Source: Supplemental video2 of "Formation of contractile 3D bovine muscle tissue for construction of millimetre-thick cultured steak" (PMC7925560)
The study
The authors embed bovine myocytes, isolated from commercial fresh beef, in a hydrogel held between two anchors 7 mm apart, and culture them for up to 14 days to form a fibre-shaped tissue. They compare two hydrogels (collagen, or a fibrin-Matrigel mixture), each cultured with or without daily electrical stimulation (1 Hz, 2 ms pulses, 3 V/mm, 2 h per day from day 3 to day 14).

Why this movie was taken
It is one of two movies cited together for the comparison of tissues made with the two hydrogels, observed by microscope while electrical pulses are applied. The caption does not say which hydrogel or culture condition this one shows. Single panel, apparently transmitted light, no fluorescent marker; the dark horizontal band is taken to be the fibre-shaped tissue. The fine grid pattern may come from filming a screen. No label, clock or scale bar is visible in the frames supplied; such tissues are on average about 295 µm in diameter. Frame interval and pulse times are not given.

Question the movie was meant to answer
Does the tissue move when electrical pulses are applied, and if so, how much and with what timing?

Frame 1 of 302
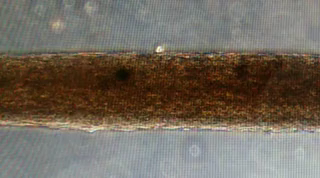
The tissue is a millimetre-scale strand of bovine muscle cells that have pulled their hydrogel into a compact cord between two anchors 7 mm apart, only part of which is in view. In such constructs, cell traction squeezes the gel, and because the anchors resist shortening, tension builds along the axis and guides myoblasts to align and fuse into myotubes. This strand fits that history: its margins are straight and nearly parallel, fine streaks run lengthwise, especially in the thin fibrous layer along one margin, and the body is dense enough to block much of the transmitted light. Individual myotubes and striations are not resolved, so the frame cannot show how mature the cells are.

In working muscle, a pulse depolarises the membrane, voltage sensors in the T-tubules open ryanodine receptors, and calcium released from the sarcoplasmic reticulum frees actin for myosin. The movie tests whether enough myotubes here have this machinery, and are mechanically coupled well enough, to move the whole strand. With the ends held, any twitch should appear mainly as small local displacements, which the dark inclusion within the strand and the particle on its surface can report. The strand is intact and taut-looking, but one frame cannot tell rest from contraction.

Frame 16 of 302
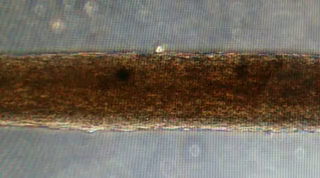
The strand holds still over these 15 frames: its myotubes produce no coordinated shortening large enough to see. The dark inclusion keeps its place within the tissue, the surface particle stays at the same point on the margin, and the width does not change, so there is neither a twitch nor a slow drift in length. The tissue also shows no spontaneous beating in this stretch, which some cultured myotubes do without stimulation.

Whatever tension the strand carries between its anchors is therefore steady here, probably set by the cells' standing actomyosin traction and the stretched matrix rather than by calcium-triggered twitches. This does not yet show that the muscle is unresponsive. Pulse times are unknown, so the interval may simply fall before or between pulses. Small contractions in scattered myotubes could also be absorbed by the surrounding gel, leaving no displacement visible at this resolution. These frames give a resting baseline for the inclusion and the particle.

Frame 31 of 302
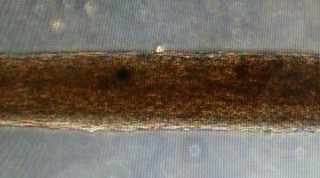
The strand makes a first brief movement: near frame 18 this whole stretch of tissue shifts sideways toward its fibrous margin, stays displaced for about six frames, and is back near its starting place by frame 24. The inclusion, the surface particle and both margins move together, while the spots outside the tissue stay put, so the tissue has moved within the field; the camera has not. At the average diameter the sideways shift is about 2 µm, with about 1 µm along the axis.

Fast onset followed by full return is what a twitch looks like: released calcium lets myosin pull, and reuptake then lets the stretched matrix recoil. This stretch neither widens nor visibly shortens, so it is probably being carried by a change of tension in the anchored cord, perhaps as a slight bow is pulled straight. A single event cannot show that a pulse caused it, and a nudge to the dish could look similar if the outside spots are dust in the optics.

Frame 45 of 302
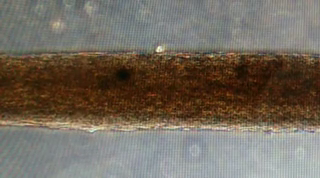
The strand rests over these 14 frames: its myotubes produce no further movement, and the dark inclusion, the surface particle and both margins hold the places to which they returned after the first shift. No contracture builds up, so any tension added in that shift has been released, as expected if calcium was taken back into the sarcoplasmic reticulum and the cross-bridges let go.

The strand also shows no second spontaneous movement here. Irregular beating, which some cultured myotubes do without stimulation, becomes a little less likely as the cause of the first shift, but one event followed by a quiet gap has no rhythm to test. If the movie runs near 30 frames per second and the pulses come at the 1 Hz culture rate, the next pulse would fall about 30 frames after the first shift, just beyond this interval.

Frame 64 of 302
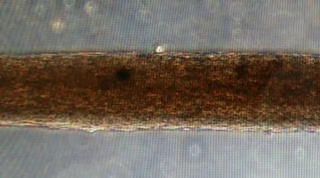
The strand moves a second time, in the same way as the first: from frame 46 it begins to shift toward its fibrous margin, reaches about 2 µm at frames 49-51 if it is of average diameter, and is back near rest by frame 54. The inclusion, the surface particle and both margins again travel together, with a smaller shift along the axis, while the spots outside the tissue hold still.

The repeat comes about 30 frames after the first, with nearly the same size and direction. That makes a chance nudge less likely and fits myotubes responding to regular pulses, which would be 1 Hz if the movie runs near 30 frames per second. In cultured mouse myotubes, 1 Hz pulses also drive visible contraction with a calcium transient (PMC3534077). Here the movement is tiny, so probably few myotubes contribute, each develops little force, or the held ends make most of the response isometric. For the rest of the interval the strand is quiet.

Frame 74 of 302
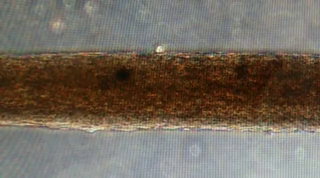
The strand is at rest for these ten frames, in the gap between movements. The surface particle, the dark inclusion and the adjoining margins hold position, so the myotubes have relaxed fully enough for the matrix to carry the strand back to its baseline, and no tension visible as displacement carries over from the last shift.

A quiet gap is what separate twitches should leave. Tension rises only while calcium is high around the filaments, and if the spacing is about a second, each response should be finished well before the next. Faster pulsing would let twitches add up into a held contraction. Transmitted light shows only movement, so weaker or scattered activity between the visible shifts would go unseen.

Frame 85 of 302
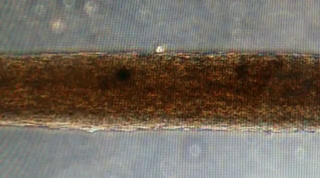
The strand moves a third time, shifting toward its fibrous margin at frame 77, staying fully displaced until frame 81, and almost back at rest by frame 85. The inclusion, the surface particle and both margins travel together by just under 2 µm at the average diameter, slightly less than before, and the spots outside the tissue do not follow.

Three events about 30 frames apart now make a rhythm, so the movement probably follows paced stimulation, although no pulse mark confirms it. The rise is complete within a frame or two, while the return takes several. In skeletal muscle force rises quickly as calcium is released and falls more slowly as pumps clear it, and a cord recoiling through its gel could slow the return further. Repeated or merged frames in the file limit how well the rise and fall can be timed.

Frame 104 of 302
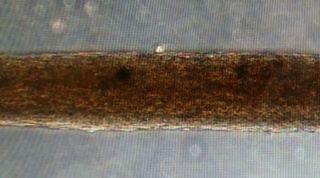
The strand rests over these 19 frames. The dark inclusion, the surface particle and the small bump on the fibrous margin settle by a few tenths of a micrometre at most toward baseline at the start and then hold their places, and nothing suggests a held contraction.

This small slow settling could be viscoelastic recoil: collagen and fibrin gels flow a little as well as stretch, so a cord released from tension can creep the last part of the way home after the cross-bridges have detached. It is close to the detection limit, and video compression that corrects the picture gradually could imitate it. Either way, the baseline after the third shift is close to the baseline before it, so the movements leave no visible lasting shortening.

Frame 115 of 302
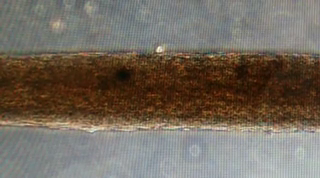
The strand moves a fourth time: it shifts toward its fibrous margin from frame 107, stays about 2 µm displaced until frame 112 if it is of average diameter, and has mostly returned by frame 113. The inclusion, the particle and both margins move together, the width does not change measurably, and the spots outside the tissue stay put.

The unchanged width matters. Muscle keeps its volume, so myotubes shortening within this stretch should make it thicker as well as drawing its markers together; neither is seen. The visible stretch is therefore carried almost as a rigid piece, and the active shortening probably lies elsewhere along the cord or is too small to measure. In an anchored cord with a slight bow, a rise in tension would straighten it and move the middle sideways even if its length barely changed, which is a guess because neither anchor is in view.

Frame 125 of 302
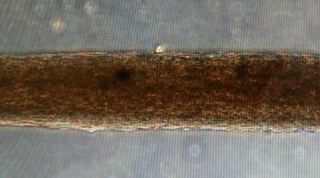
The strand is at rest over these ten frames, its fourth shift complete. The surface particle, the dark inclusion and the streaks along the fibrous margin creep by no more than a few tenths of a micrometre toward baseline and otherwise stay put.

A cord that moves and then relaxes must hold two kinds of tension. Standing traction and stretched matrix keep it compact between the anchors all the time, and something brief is added on top. Fibroblasts, which muscle isolates often include, can provide the first kind but cannot twitch, so if the brief shifts are contractions they point to at least some excitable myotubes with working sarcomeres. How many cannot be told from so small a movement.

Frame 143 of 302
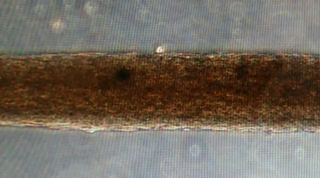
The strand moves a fifth time: it shifts toward its fibrous margin at frame 138, reaches about 2 µm at the average diameter within two frames, and is still partly displaced at frame 143. The inclusion, the surface particle and both margins travel together, and the spots outside the tissue do not.

The matrix is one possible reason the movement stays so small. In engineered muscle the gel both impedes shortening and transmits force poorly: matrix lying beside the myotubes should be soft so as not to resist them, while matrix joining them end to end should be stiff enough to carry their pull (PMC6389954). A dense cord with short, weakly joined myotubes would lose much of its force internally. The two hydrogels could differ in this respect, but one strand's small movement does not identify which it contains.

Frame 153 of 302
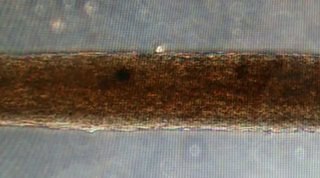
The strand completes the return from its fifth shift at the start of this interval and then rests. By frame 144 the surface particle, the dark inclusion and the streaks of the fibrous margin are nearly back where they were, and they stay there, as does the strand's position relative to the out-of-focus spots outside it.

The displaced phase lasted about six frames, or some 0.2 s if the movie runs near 30 frames per second. That suits a brief skeletal twitch, in which one pulse of calcium is cleared within a few tenths of a second, better than slow non-muscle contraction: actomyosin traction by fibroblasts normally changes over minutes. The cord's quick return also shows that it is elastic enough to recoil, with no visible slack left behind.

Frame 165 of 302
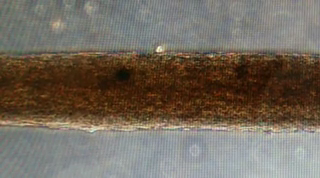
The strand is at rest over these 12 frames, in the gap before the next expected movement. The dark inclusion, the surface particle and the streaks of the fibrous margin hold position, and the core's coarser texture stays put beneath the flicker.

One further possible reason for such small shifts is where living muscle sits in the cord. Oxygen diffuses only about 100-200 µm into engineered tissue (PMC10295847), so a strand near 295 µm across lies close to that limit at its centre. In engineered cords of mouse muscle about a millimetre thick, myotubes formed mainly in the periphery (PMC9494718). If the same held here, an outer shell of active myotubes would have to drag a passive interior. That is a guess: the core's darkness reflects thickness and density and says nothing about viability.

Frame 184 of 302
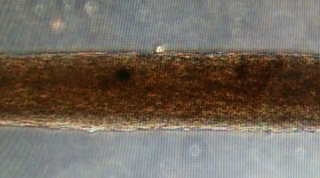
The strand moves a sixth time: it starts toward its fibrous margin at frame 166, is fully displaced by about 2 µm at frames 169-171 if it is of average diameter, and drifts back to near rest over the next few frames. The surface particle, the dark inclusion and both margins keep their spacing and travel together, and the spots outside the tissue stay still.

Only about 1.3 mm of the 7 mm cord is visible at that diameter. All segments are in series, so shortening anywhere along the cord pulls on this stretch and can shift it without deforming it. That is the pattern seen here, and the small common shift along the axis, from the inclusion toward the particle, hints at a pull from that end. The shift is well under a micrometre or near it, so this is tentative.

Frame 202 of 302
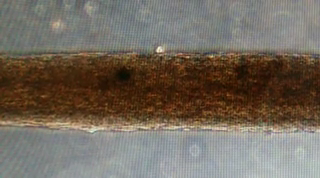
The strand moves a seventh time: at frame 197 it shifts toward its fibrous margin, stays just under 2 µm displaced until frame 201 if it is of average diameter, and is partway back at frame 202. The inclusion, the surface particle and both margins again move as one piece, with the spots outside the tissue still.

The rhythm has now held for seven events, each 28-31 frames after the last, with no missed beat and only slight variation in size. If these are paced twitches, enough membranes reach threshold on every pulse, and stored calcium is released and recovered in time for the next. The weak step would then lie after excitation, in the number of organised sarcomeres, the share of muscle cells, or the transfer of force to the cord. An isometric response between stiff anchors would also look this small, so displacement alone cannot rank them.

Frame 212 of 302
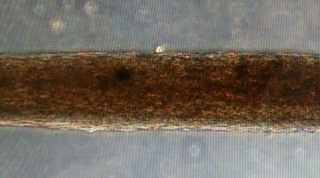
The strand finishes relaxing from its seventh shift during the first few frames: the inclusion, the surface particle and both margins slide back toward baseline by about frame 207, somewhat more gradually than after earlier shifts. A slower return could come from recoil of the gel or from variation in how the myotubes relax, but the difference is too small to choose between them.

At frames 211-212 the strand then jumps slightly along its axis, by about 1 µm at the average diameter. This is a different kind of movement: the spots outside the tissue jump the same way and at the same moment, so the recording itself was probably jolted, and I do not count it as a contraction. It also comes well before the next shift would be due.

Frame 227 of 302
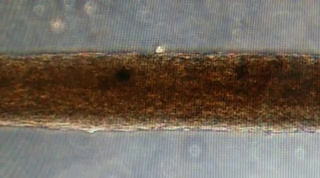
The strand begins an eighth shift at the end of this interval: at frame 226 it starts to move toward its fibrous margin and by frame 227 it is most of the way across, about 30 frames after the seventh. Both margins move the same way, so the cord is again displaced sideways without widening.

Before that, the strand flicks back and forth along its axis every two frames between frames 211 and 220. The spots outside the tissue flick with it, so this is most likely shake of the recording, not unfused contractions. The two movements separate cleanly in the biology: the myotubes' probable response is sideways, outlasts several frames and keeps its rhythm, whereas the shake is mainly along the axis, is shared by everything in view and alternates too fast for skeletal muscle to contract and relax if the movie runs near 30 frames per second.

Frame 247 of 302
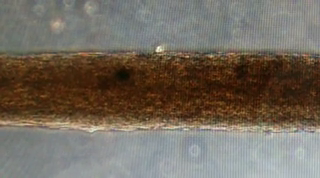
The strand completes its eighth shift: it is fully displaced toward its fibrous margin at frames 228-232, by about 2.5 µm at the average diameter, then returns to near rest by frame 237 and stays there apart from small jolts. The surface particle, the inclusion and both margins travel together. The outside spots now jitter as well, but their sideways movement is clearly smaller than the tissue's, so most of the shift still belongs to the cord.

This is the largest measured displacement so far, but shake adds enough uncertainty that I would not read it as stronger contraction. The timing is safer than the size, since the event falls where the rhythm predicts. The smaller jolts that follow are shared with the spots outside the tissue and say nothing about the myotubes.

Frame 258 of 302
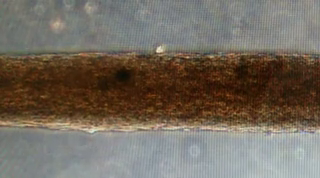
The strand starts its ninth shift at the end of this interval: it moves part of the way toward its fibrous margin at frame 255 and reaches nearly the full displacement, a little over 2 µm at the average diameter, by frame 258. Jolts shared with the spots outside the tissue continue before and during it, so the exact starting frame is uncertain.

The rhythm is kept, and the size stays in the range of the earlier events. There is therefore no clear potentiation, the strengthening of twitches after activity that in fast muscle is largely explained by phosphorylation of myosin light chains (PMC6838751), nor clear fatigue. Neither would be expected to be large after so few widely spaced twitches, so steadiness over nine events mainly shows that the response is repeatable; it does not tell how mature the myotubes are.

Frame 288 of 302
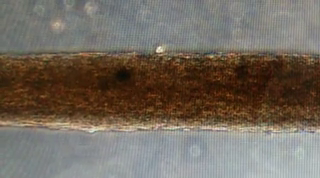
The strand moves twice in this interval. It relaxes from its ninth shift over frames 259-264, rests for about 20 frames apart from jolts shared with the spots outside, and then begins a tenth shift toward its fibrous margin at frame 286, still displaced at frame 288. The two events are again about 30 frames apart, and both margins, the inclusion and the particle go the same way.

The recording was made during stimulation, and a response this regular is most simply explained as paced, weak twitching of the myotubes. The alternative worth keeping is that each pulse disturbs the bath or the holder, because current through medium can move fluid or electrodes slightly and would keep the same beat. Blocking myosin with blebbistatin should abolish a true twitch and leave such an artefact. An anchor force sensor would show whether force rises more than the tiny displacement suggests.

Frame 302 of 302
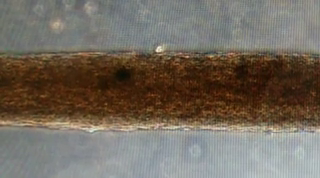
The strand ends the movie by finishing its tenth shift: it is fully displaced toward its fibrous margin at frames 289-292, by about 2 µm at the average diameter, returns by frame 294 and rests until the end. The inclusion, the surface particle and the bump on the fibrous margin move together and keep their spacing; later small jumps along the axis are shared with the spots outside the tissue.

For the question of movement, the cord shifts by under 1% of its diameter, ten times, about every 30 frames, and settles back each time. Probably these are paced twitches of a small or weakly coupled population of myotubes that nudge the whole stretch sideways without measurably shortening it. The cord's compactness needs only traction and matrix, so it does not predict how well the tissue contracts. The movement does not identify the hydrogel.

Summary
Bovine muscle cells compact their gel into a cord, and the anchors hold it under tension. A pulse should depolarise the myotubes, release stored calcium and make them shorten; reuptake should then let the matrix recoil. Here the cord makes ten small, brief movements. Each time the whole visible stretch, with both margins, the dark inclusion and the surface particle, shifts sideways toward the fibrous margin, with a smaller shift along the axis, and then returns. The events begin near frames 18, 46, 77, 107, 138, 166, 197, 226, 255 and 286. They come 28-31 frames apart and stay displaced for about 5-8 frames. At 30 frames per second, which is not given, that would be once per second and about 0.2-0.3 s each. Through the first seven events the spots outside the tissue stay still, so the shifts are not camera shake. From frame 211 the recording is also jolted: quick jumps, mainly along the axis, are shared by tissue and surroundings and are not contractions. The cord returns to near baseline each time, with no contracture. These are probably weak paced twitches.

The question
Largely answered. The tissue moves, slightly and regularly: about 2 µm sideways and under or near 1 µm along the axis if the cord is of average diameter, under 1% of its width, about every 30 frames. The rhythm would match 1 Hz pacing at 30 frames per second, but without pulse marks neither pacing nor delay can be proved. Video compression is an unlikely cause, because the tissue is displaced in one direction and comes back while neighbouring spots do not move. It does blur the timing by a few frames. The companion movie of another tissue shows the same interval, but its displacement is about six times larger relative to diameter and varies along the cord. This strand is therefore the much weaker mover of the two. The movie does not say which hydrogel it contains.

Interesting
1. The cord swings sideways as a unit. Both margins move the same way, the width stays constant, and no shortening is measurable within the visible stretch. Probably contraction elsewhere raises tension and straightens a slight bow, or an anchor yields a little. If the outside spots are dust in the optics, a pulse-linked nudge of the dish or holder could also do this. Filming the whole cord with both anchors, and blocking myosin with blebbistatin, would separate these.

2. Events recur with similar size, without missed beats, clear potentiation or fatigue. If they are twitches, excitation and calcium reuptake keep pace with each pulse, at least in some myotubes. My confidence is high that the tissue moves and moderate that myotubes cause it. Marking pulses and varying their rate would test the link.

3. Motion is tiny although the cord is compact and taut. Cells that compact gel need not be contractile, so few or immature myotubes may work against the matrix, which in other engineered muscle both impedes shortening and transmits force poorly (PMC6389954), or force may be nearly isometric. This is a guess. Anchor force, calcium imaging, and sarcomere and fibroblast staining through the cord would distinguish these.

